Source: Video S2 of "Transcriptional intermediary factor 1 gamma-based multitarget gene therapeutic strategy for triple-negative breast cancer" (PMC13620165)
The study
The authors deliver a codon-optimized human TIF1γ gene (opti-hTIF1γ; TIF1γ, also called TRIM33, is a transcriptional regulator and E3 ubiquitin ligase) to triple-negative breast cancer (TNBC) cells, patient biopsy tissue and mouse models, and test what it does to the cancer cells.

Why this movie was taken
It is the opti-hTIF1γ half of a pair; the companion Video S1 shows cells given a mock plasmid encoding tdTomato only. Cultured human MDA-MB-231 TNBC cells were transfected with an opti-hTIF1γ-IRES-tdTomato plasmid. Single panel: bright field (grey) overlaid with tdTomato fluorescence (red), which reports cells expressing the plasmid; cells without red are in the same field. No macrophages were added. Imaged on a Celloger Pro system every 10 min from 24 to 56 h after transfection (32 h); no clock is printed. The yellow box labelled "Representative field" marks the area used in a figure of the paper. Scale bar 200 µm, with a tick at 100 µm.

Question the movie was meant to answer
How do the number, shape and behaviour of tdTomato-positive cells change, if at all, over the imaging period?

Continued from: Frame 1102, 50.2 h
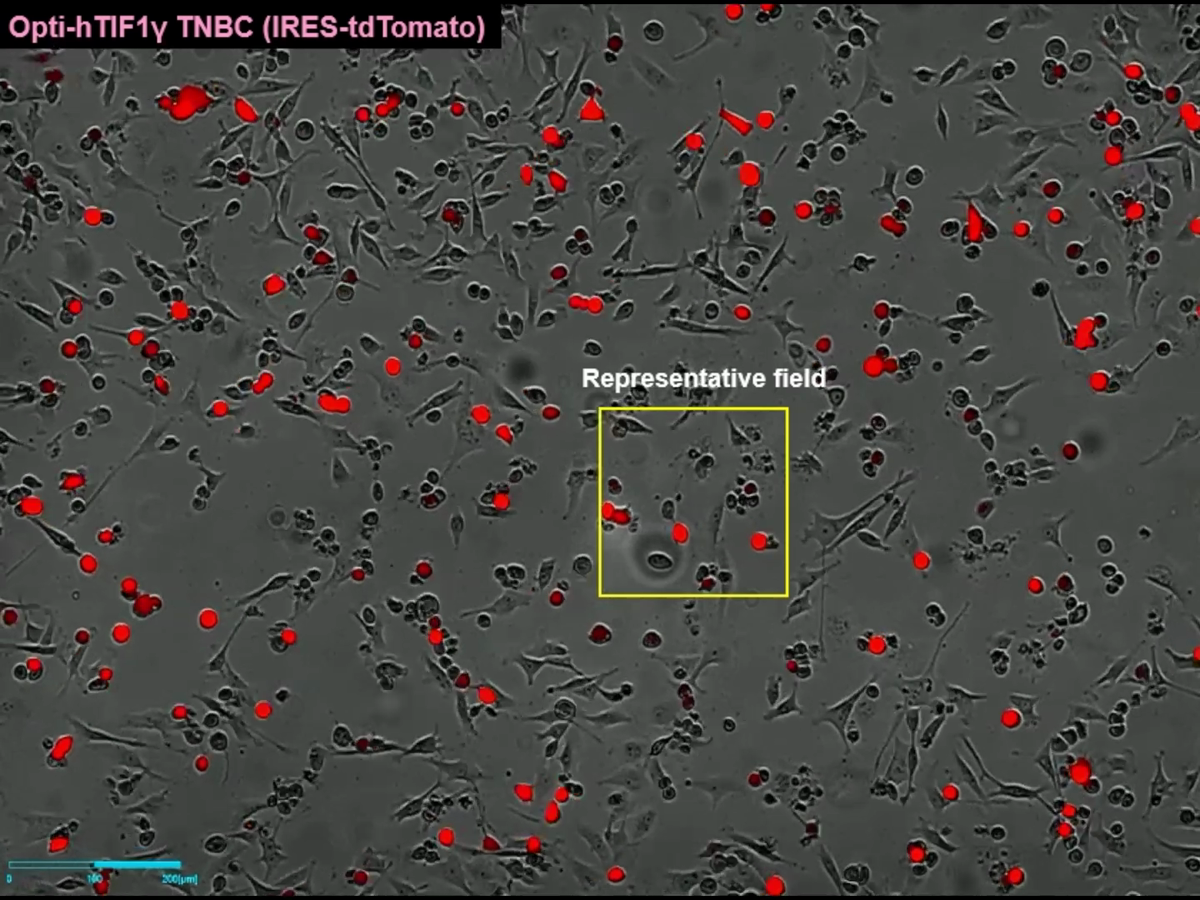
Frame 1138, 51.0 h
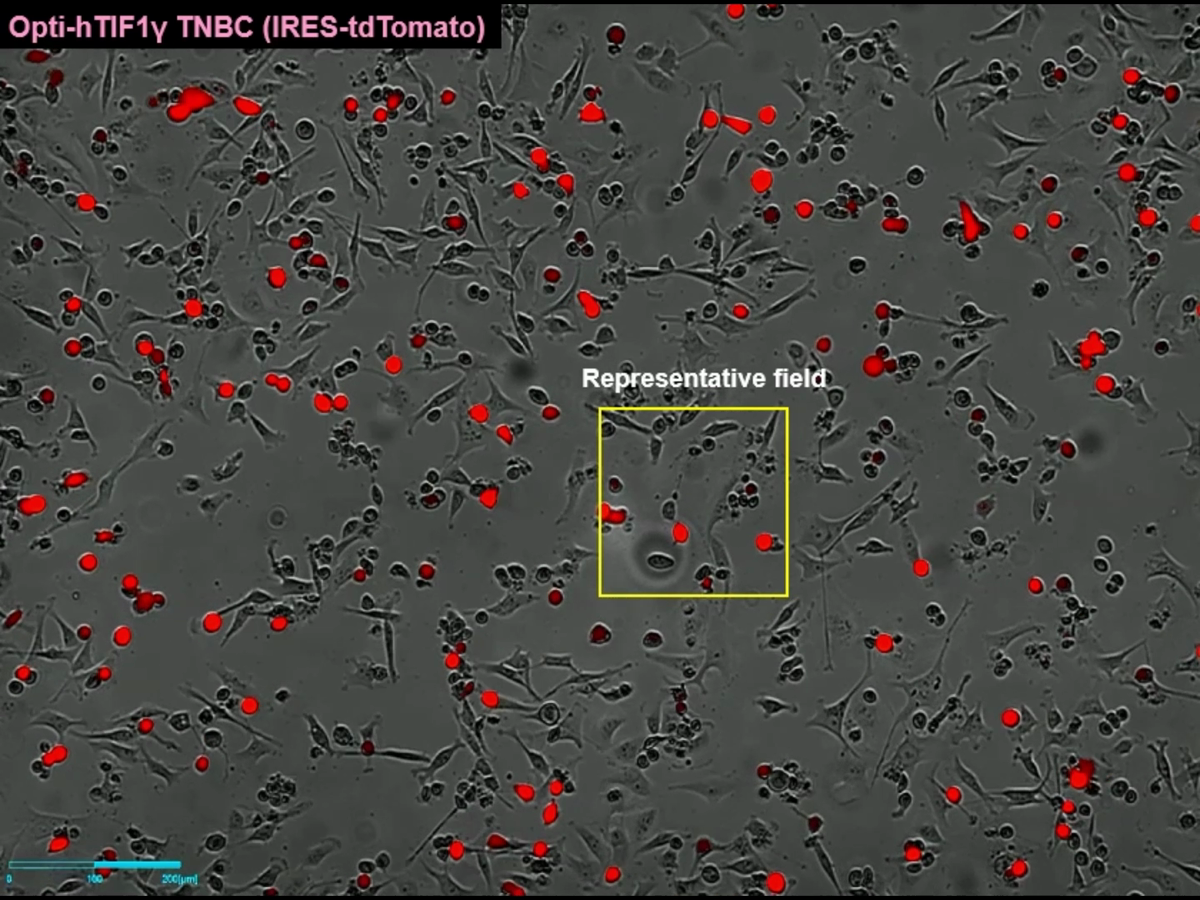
Passive rearrangement of weakly attached expressers dominates this interval, with no abrupt lysis and no completed division. Far to the right of the representative field, a packed cluster of several touching expressers looks nearly continuous at 50.5 h and shows separate lobes by 50.8 h. These bodies had gathered there hours earlier, so the lobes are mainly neighbours shifting against each other; blebbing of one of them is possible but cannot be told apart.

Above and right of the field, the large sphere that took over one cell's cytoplasm begins to lose tdTomato after about 50.5 h, smoothly rather than suddenly, which suggests a slow leak through a membrane that has not burst.

Elsewhere, expressers are mostly moved rather than moving. A touching pair near the upper middle swings through a large angle and then overlaps into one elongated outline, as expected for passive bodies on crawling neighbours. Left of the field, a joined body resolves into two touching round ones, but these were two separate cells before they met, so this is not division.

A wedge-shaped expresser far up and right of the field stays extended. The field's three bright expressers remain compact while unmarked cells stretch between and above them, so the local surface still supports adhesion.

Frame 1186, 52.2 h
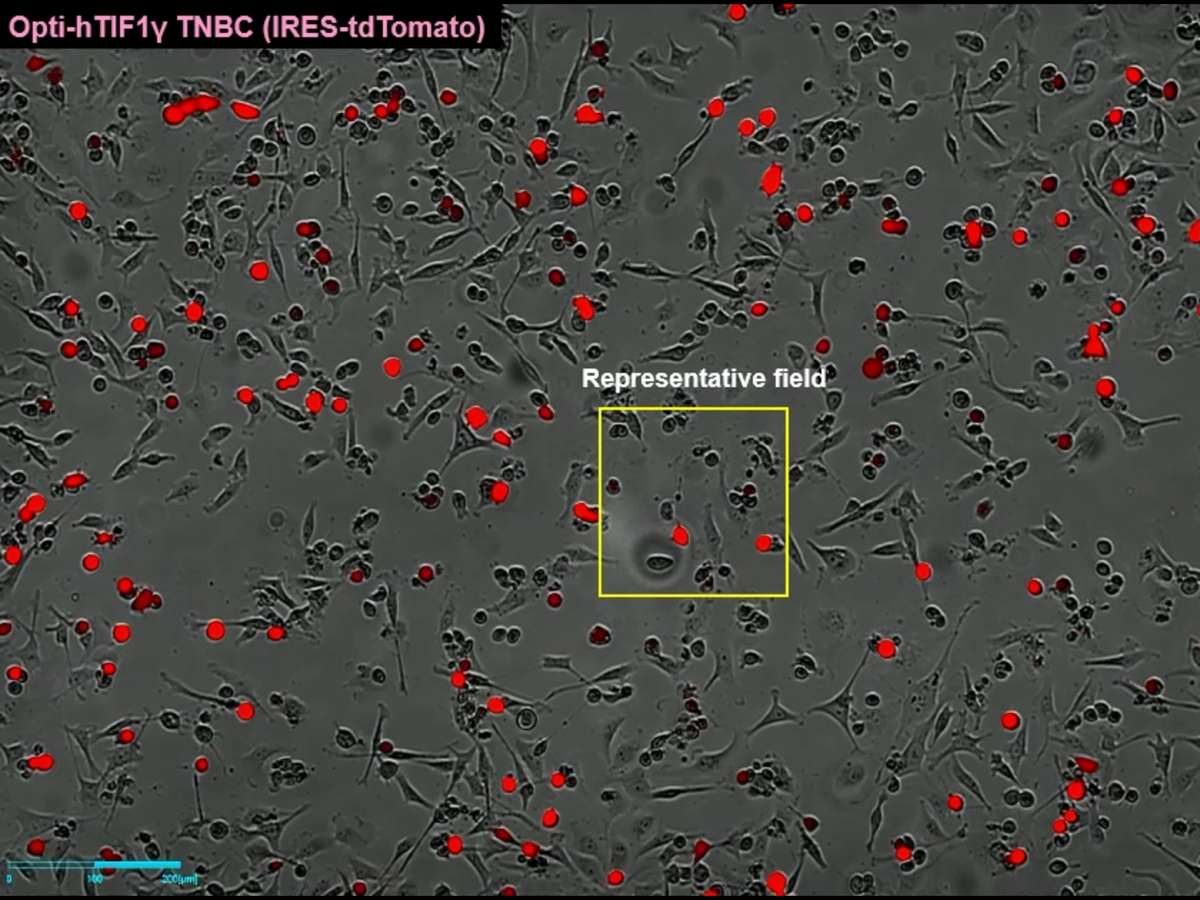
Expressers lose cytoplasm at different speeds and contract, while an unmarked cell divides. In the upper-left culture, a bright compact expresser holds its tdTomato until about 52.0 h, then dims sharply by 52.2 h without vanishing, probably the start of membrane leakage. Further left, an irregular expresser shrinks and fades over most of the hour, and the large sphere above and right of the representative field fades steadily, by about a third since 50.2 h; both fit slower leakage.

To the right of the field, an unmarked spindle rounds by 51.4 h, is two cells by 51.7 h, and both daughters are elongated by 52.2 h. Mitosis and re-spreading are therefore still available in this culture nearly 28 h into imaging.

Expressers that round do not follow it. The wedge-shaped one far up and right of the field, extended for hours, becomes a compact body among unmarked round cells, and a short spindle near the upper middle rounds by about 51.6 h. Neither cleaves. The packed cluster far to the right takes a triangular outline as its members shift.

One of the field's three bright expressers shifts out across its left edge, probably by being carried, so fewer positive cells there does not mean death.

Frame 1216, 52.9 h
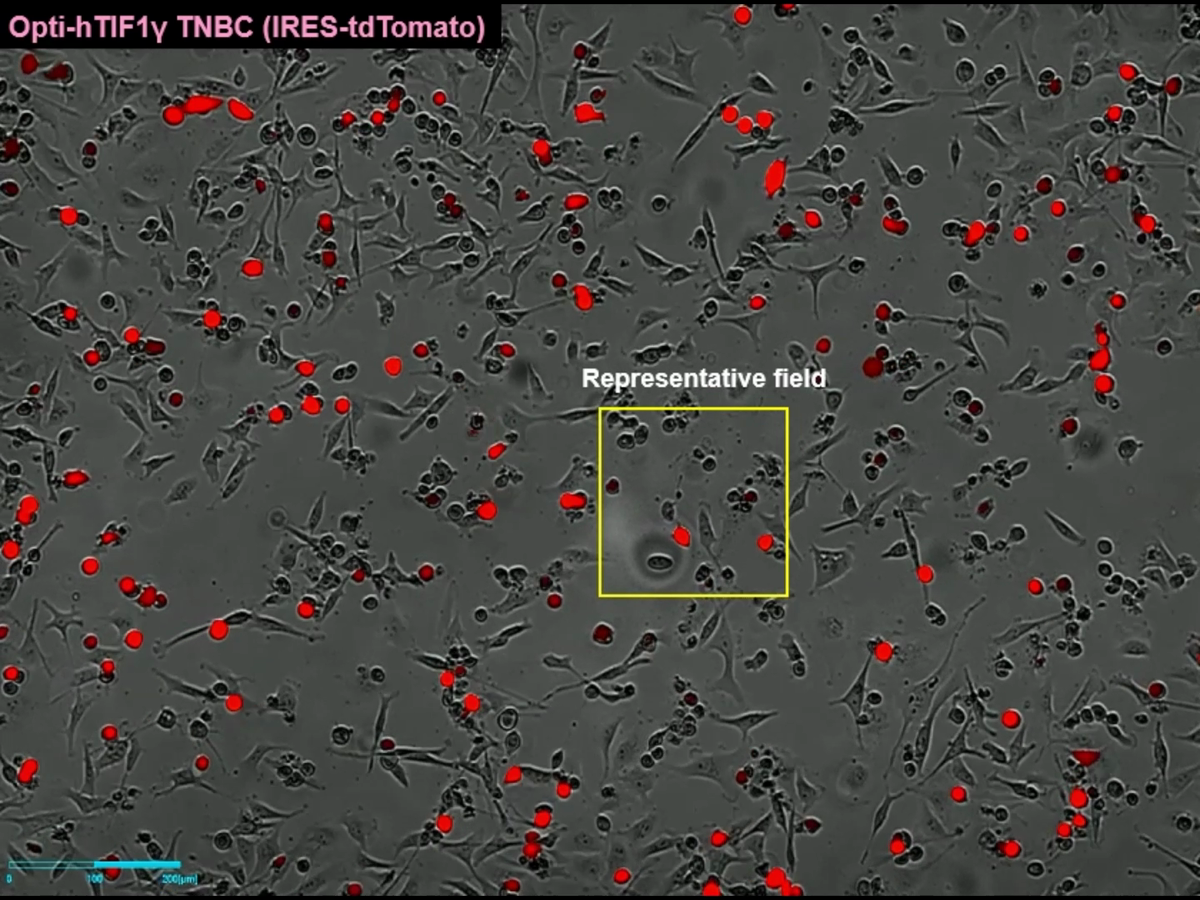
Plasma-membrane failure claims another bright expresser, this time with the sequence well resolved. Left of the representative field, a compact cell turns irregular by about 52.3 h, breaks into lobes by 52.5 h while still bright, dims through 52.6 to 52.8 h, and by 52.9 h is a granular remnant with almost no tdTomato. Lobing before leakage fits apoptotic blebbing followed by secondary necrosis, although no death marker confirms it. The small bright expresser touching it keeps its signal, so the failure is cell-autonomous at this range. The unmarked stellate cell beneath them withdraws or moves away by 52.9 h.

Far to the right, the triangular cluster strings out into a column of separate bodies, as expected for loosely attached neighbours rather than one spreading cell. Lower left, a round expresser shifts tens of micrometres along stretched unmarked cells, probably carried. High above and right of the field, another lengthens into a smooth oval, so some cytoskeletal remodelling persists. The field's two remaining bright expressers stay compact, and no division among expressers is clear.

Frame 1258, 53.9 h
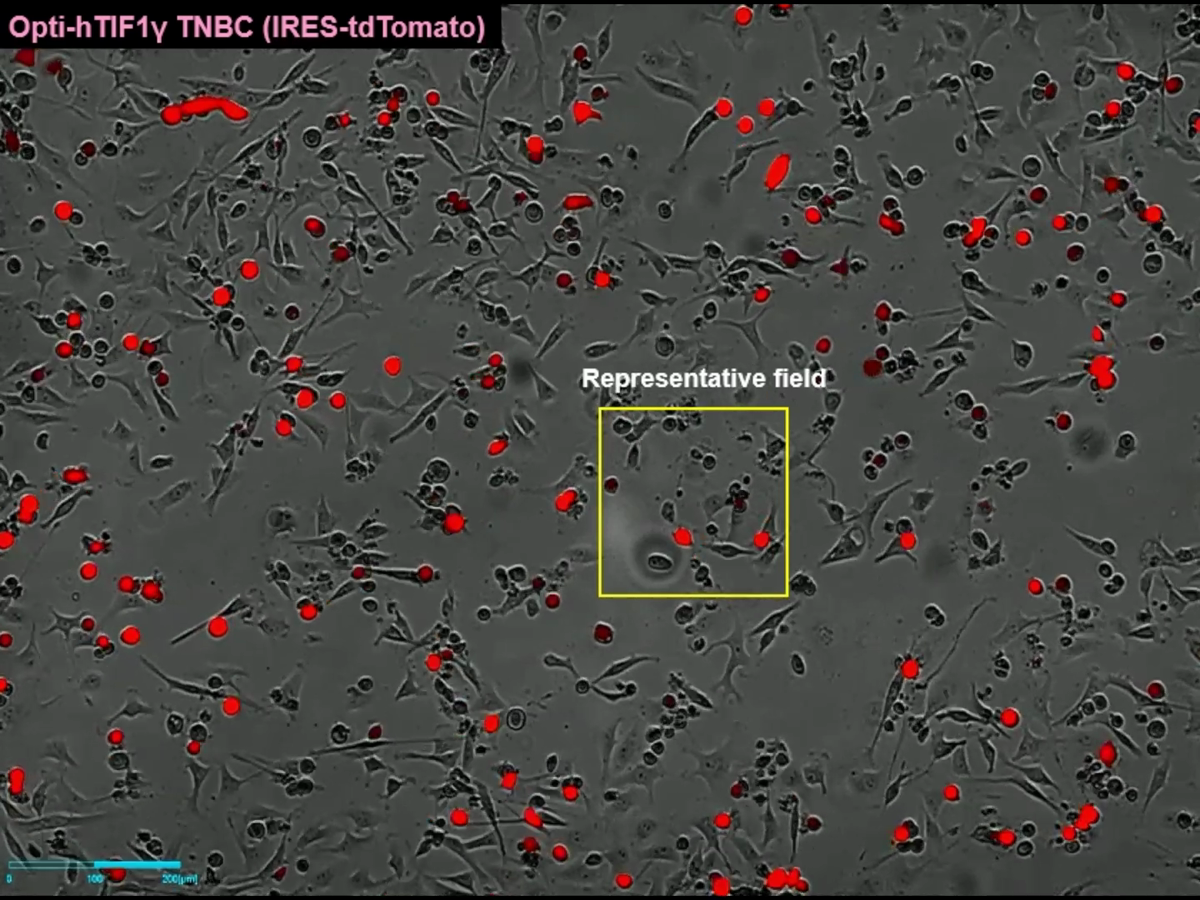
Contraction and passive transport dominate this interval, and I see no clear lysis of a bright expresser or completed division. At the lower right, a dim, triangular expresser stays spread until about 53.5 h, then becomes compact and brighter by 53.9 h. Such quick recoil fits adhesion release, and the gain is probably the same tdTomato in a thicker cell rather than new synthesis.

To the right of the representative field, a bright round expresser shifts tens of micrometres as the unmarked cell attached to it withdraws a long process and becomes stellate, so the marked cell is probably being pulled. In the upper left, touching expressers merge into one curved outline, likely overlap, while three stacked ones at the far right pack together; neither shows fusion or proliferation.

Some cytoskeletal control survives: the oval expresser high above the field gains pointed ends. The field's two bright expressers stay compact, while an unmarked spindle swings to stretch between them, showing that the local surface still supports crawling.

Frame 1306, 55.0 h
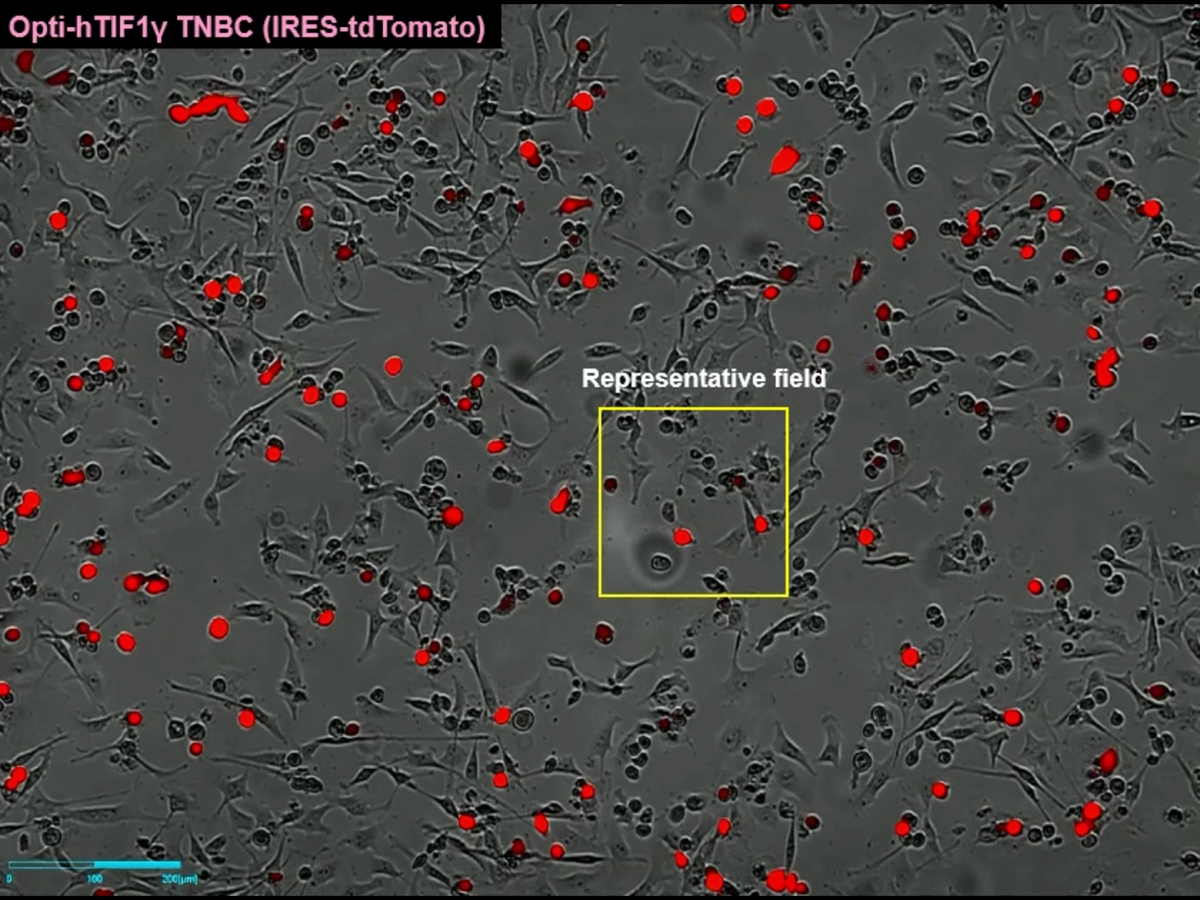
Slow leakage finally empties the large sphere that drained one expresser earlier. Above and to the right of the representative field, this round body was among the brighter ones at 50.2 h and has faded steadily since; its remaining tdTomato becomes speckled by about 54.5 h and shrinks to a central trace by 55.0 h inside a pale, round outline. Loss over nearly five hours, without collapse, fits a membrane that is leaky but not torn, unlike the expressers that empty within half an hour. Its dimness late on is a consequence of leakage and says nothing about how strongly the cell expressed the construct.

Other expressers still remodel. In the left half of the culture, a compact one elongates into a short rod between about 54.6 and 55.0 h, so rounding is still partly reversible this late, although squeezing by attached neighbours could contribute. The oval expresser high above the field broadens into a teardrop, retaining cytoskeletal control.

The marked cell pulled earlier to the right of the field now moves about 40 µm toward it, mostly after 54.6 h. Left of the field, two separate expressers come together, again probably carried rather than divided. The field's two bright cells stay compact, and I see no clear completed division among expressers.

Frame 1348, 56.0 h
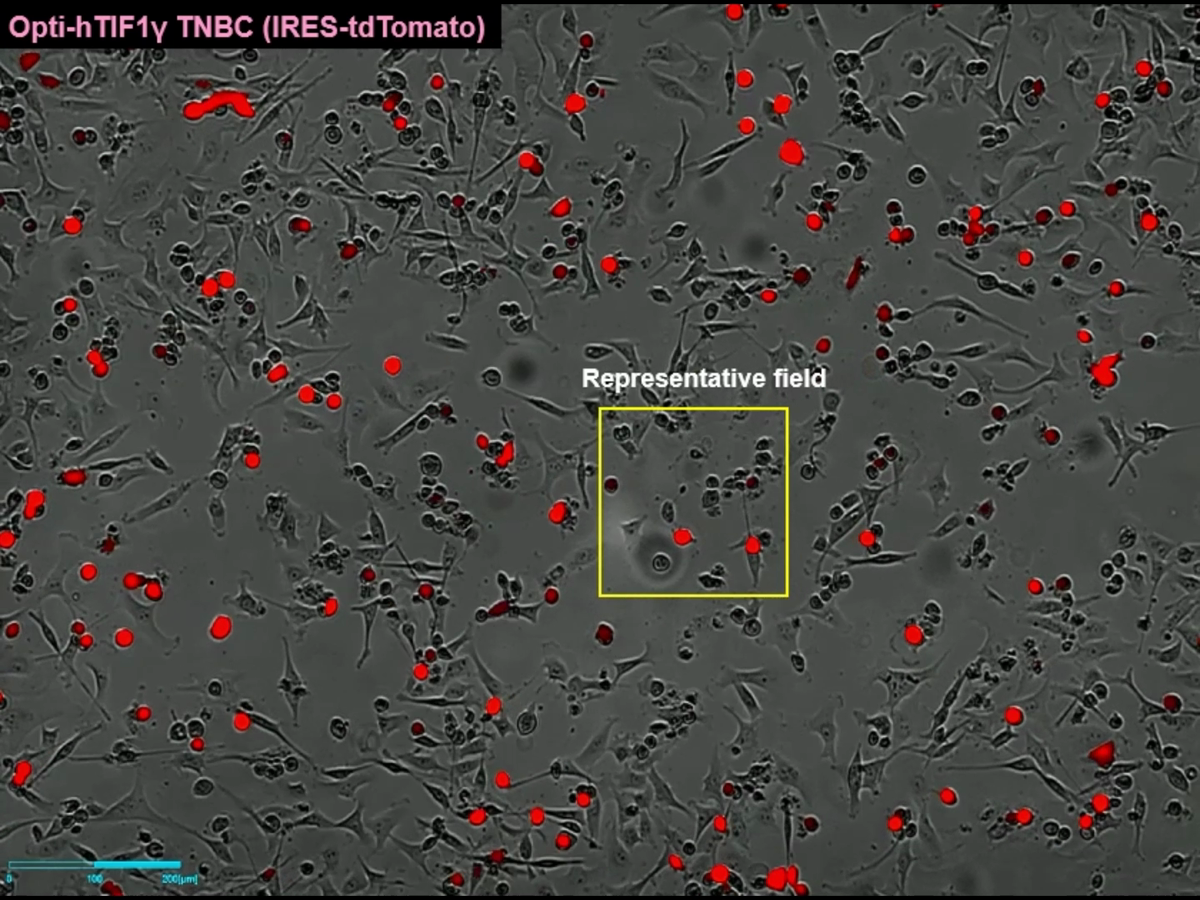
Expressers still die and contract at the end of recording. Left of the representative field, a bright compact cell keeps its tdTomato to 55.5 h and is a granular, signal-free remnant by about 55.6 h, so its membrane probably ruptured within about 10 min. The slowly leaking sphere loses its last trace by about 55.8 h, leaving a pale, empty outline that keeps its shape. High above the field, the teardrop rounds by about 55.2 h, and a spindle nearby shortens by 55.5 h, whereas an expresser at the lower right gains triangular edges. Three expressers left of the field gather beside a spreading unmarked cell, probably carried. The field's two bright cells stay compact.

Over 32 h, positive cells rise severalfold, mainly by crossing detection, and then slip back slightly; most end rounded, some lyse, and only one probable division was seen among them. Unmarked neighbours still spread, crawl and in several cases divided and re-spread, suggesting a cell-autonomous effect, but only comparison with mock-transfected cells could separate opti-hTIF1γ from transfection or plasmid-expression stress.

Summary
The plasmid makes MDA-MB-231 cells co-express opti-hTIF1γ and tdTomato from one transcript, so tdTomato marks construct expression but not TIF1γ activity. At 24 h about two dozen cells are positive, roughly half of them elongated. By 39 to 41 h about 130 to 140 are detectable and many are brighter, mainly because dim or unmarked cells cross detection. The number then slips to about 120 by 56 h as losses slightly outweigh new expression.

Expressers meanwhile lose adhesion. Some spread cells recoil into round bodies within about 20 min, while a minority re-spread even late (55.0 h). Some rounded cells bleb, then lose tdTomato abruptly and leave granular remnants (about 28.5, 38.7, 40.3, 47.2, 52.9 and 55.6 h), which fits membrane rupture, probably after apoptosis. Most rounded expressers have not leaked by 56 h. Many unmarked cells also become rounded or granular, yet others spread, crawl and divide: clear unmarked mitoses, with daughters that re-spread within about an hour, occur near 27.6, 46.4 and 51.6 h.

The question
The movie answers it partly. tdTomato-positive cells rise about five- to sixfold between 24 and 40 h, then decline by roughly 15%; the rise reports expression, not growth. Their shapes shift from a mix of elongated and compact cells toward mostly round or lobed ones: clearly elongated bodies fall from about half or more early on to about a fifth by the end. Some lyse, best resolved from 52.3 to 52.9 h and 55.5 to 55.6 h. One probable division is seen (35.3 to 35.8 h), and its products stay round for over two hours.

The cause is only partly constrained. In the mock companion (Video S1), many tdTomato-positive cells also round by 39 h, so rounding alone is not specific to opti-hTIF1γ. But there the area covered by marked cells keeps growing, from about 2.5% to 28% of the field, against about 0.2% to 2% here, and elongated cells remain 40 to 50% of those that can be separated. This supports a construct effect on spreading and persistence. The two cultures are not matched in reporter strength or transfected fraction, the mock encodes tdTomato alone, unmarked cells also die here, and there is no death marker.

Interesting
First, some rounded expressers persist for many hours. Several, including the central one in the representative field, appear in nearly the same place with tdTomato at 39.3 and 56.0 h. They could be arrested, stalled in mitosis, or dead but unleaked. In HeLa cells TIF1γ is reported to bind the anaphase-promoting complex and promote mitosis [PMC6783507], so an altered mitotic exit is a reasonable guess. Persistence is fairly certain, their state is not. Annexin V, a membrane-impermeant dye, phospho-histone H3 and a replating test would distinguish these.

Second, one expresser empties itself into a bleb. Between 48.8 and 50.2 h its tdTomato flows into a single large lobe, the original body dims to about a third, and the lobe then leaks slowly until about 55 h, leaving a pale outline. Death can thus be slow and intact-looking as well as abrupt. The transfer is well supported; its mechanism, probably cortical contraction forcing cytosol through a weak spot, is a guess. A membrane marker and a myosin inhibitor would test it.

Third, rounding leads to different outcomes in marked and unmarked neighbours. At 46.4 h an unmarked cell beside a rounded expresser divides about half an hour after rounding and its daughters spread within the next hour, whereas the expresser never clearly cleaves and later blebs. This is a few examples, not a count. Tracking every rounding event with a nuclear marker, in mock and opti-hTIF1γ cultures, would test it.

Fourth, unmarked cells probably carry rounded expressers, as in the displacements around 48.4 and 53.9 h, creating clusters that mimic proliferation. I am moderately confident; labelling unmarked cells and tracking contacts would test it.

